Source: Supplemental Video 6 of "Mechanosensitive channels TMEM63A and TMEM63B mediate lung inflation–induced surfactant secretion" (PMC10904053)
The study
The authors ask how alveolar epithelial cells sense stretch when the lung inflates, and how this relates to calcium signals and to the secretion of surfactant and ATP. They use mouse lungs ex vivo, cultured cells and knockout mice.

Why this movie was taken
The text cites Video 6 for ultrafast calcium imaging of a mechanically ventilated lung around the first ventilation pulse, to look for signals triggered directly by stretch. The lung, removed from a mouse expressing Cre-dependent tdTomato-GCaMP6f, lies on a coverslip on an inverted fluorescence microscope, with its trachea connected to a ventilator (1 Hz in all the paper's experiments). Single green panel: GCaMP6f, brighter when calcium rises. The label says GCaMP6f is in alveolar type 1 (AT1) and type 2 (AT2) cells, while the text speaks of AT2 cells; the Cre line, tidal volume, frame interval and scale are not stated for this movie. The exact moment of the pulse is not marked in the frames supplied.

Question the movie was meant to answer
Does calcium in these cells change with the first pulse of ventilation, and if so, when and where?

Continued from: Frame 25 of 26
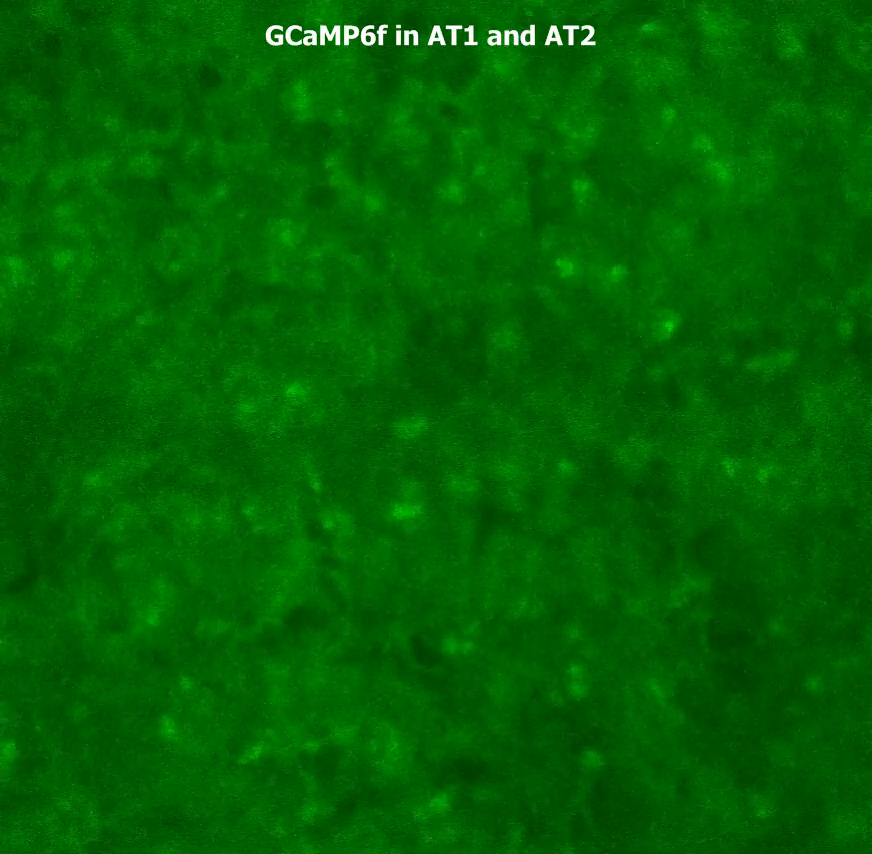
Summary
The alveolar epithelium was stretched and released once without a detectable calcium rise. In this lining, inflation pulls on thin AT1 sheets and compact AT2 cells. From other work, stretch can raise calcium through mechanosensitive channels or released ATP, promoting surfactant secretion [PMC5979391]. No clock is given, so times are frame numbers; the 26 frames hold only about 17 different images, the rest being repeats.

Through frame 5 the tissue was still. By frame 8 the upper-right cells were displaced, with a strong stretching step at frame 9. From about frame 14 to 17 the stretch axis was about 5% longer than at the start, the perpendicular axis about 2% shorter and the area about 3% larger. Recoil was visible by frame 20, largest at frames 22–23, and slow by frame 25, when spacing was within about 0.5% of its starting value. That near-complete return supports one inflation–deflation cycle over uneven filling alone. At 1 Hz the record then probably spans about a second or less. Cells and haze dimmed together by about 3% at full stretch and recovered fully, in step with area.

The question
Largely answered for large, fast signals. I saw no calcium rise, in any cell or as a spreading signal, during what is probably the first pulse. Of 161 compact spots followed with the moving tissue, none rose more than about 6%. Frames 1–5 give the baseline, 8–17 the stretch and 20–25 the release. The only shared change is the reversible dimming, which fits spread-out sensor and defocus rather than a calcium fall, though one channel cannot prove it.

This patch can respond. Video 3, labelled post-ventilation, shows the same field, and there about 20 places within it brighten by 20–40%, in different cells at different times. A 20% rise added to tracked cells here was always found; a 10% rise was found in only about half. So signals of that later size are absent during this stretch, which favours a response that follows the pulse with a delay over one locked to strain. The gap between the two recordings is unknown.

A small or slow rise is not excluded. The pulse is unmarked, AT1 signal cannot be separated from haze, and the record may end before ATP-mediated calcium rises.

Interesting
1. Strain travels unevenly. Upper-right cells move out first and return first; lower-left cells follow in both phases. Air may reach neighbouring alveoli at different times, or the coverslip may delay part of the tissue. The order is sure, the cause is not. Test: track cells over many breaths with airway pressure recorded, with and without coverslip contact.

2. Stretch is directional. One axis lengthens by about 5%, while the perpendicular one shortens by about 2%. Cells in one patch may thus receive different strain by orientation. I am fairly sure of the sizes in the image plane, but not of the strain in depth. Test: three-dimensional imaging during stepped inflation, comparing local strain with calcium.

3. The late signals are scattered, not synchronous. Every cell here is stretched within the same pulse, yet in Video 3 only some brighten, and not together. A released messenger such as ATP, or cell-to-cell differences in threshold, could do this; in mouse lung a 15-second hyperinflation also leaves AT2 cells with transient calcium oscillations rather than a raised mean [PMC9529882]. The cause is a guess, and so is the identity of the cells, because only part of the AT2 cells carry the sensor. Test: record continuously from the pulse onward with ATP broken down by apyrase or left intact, then stain for surfactant protein C.

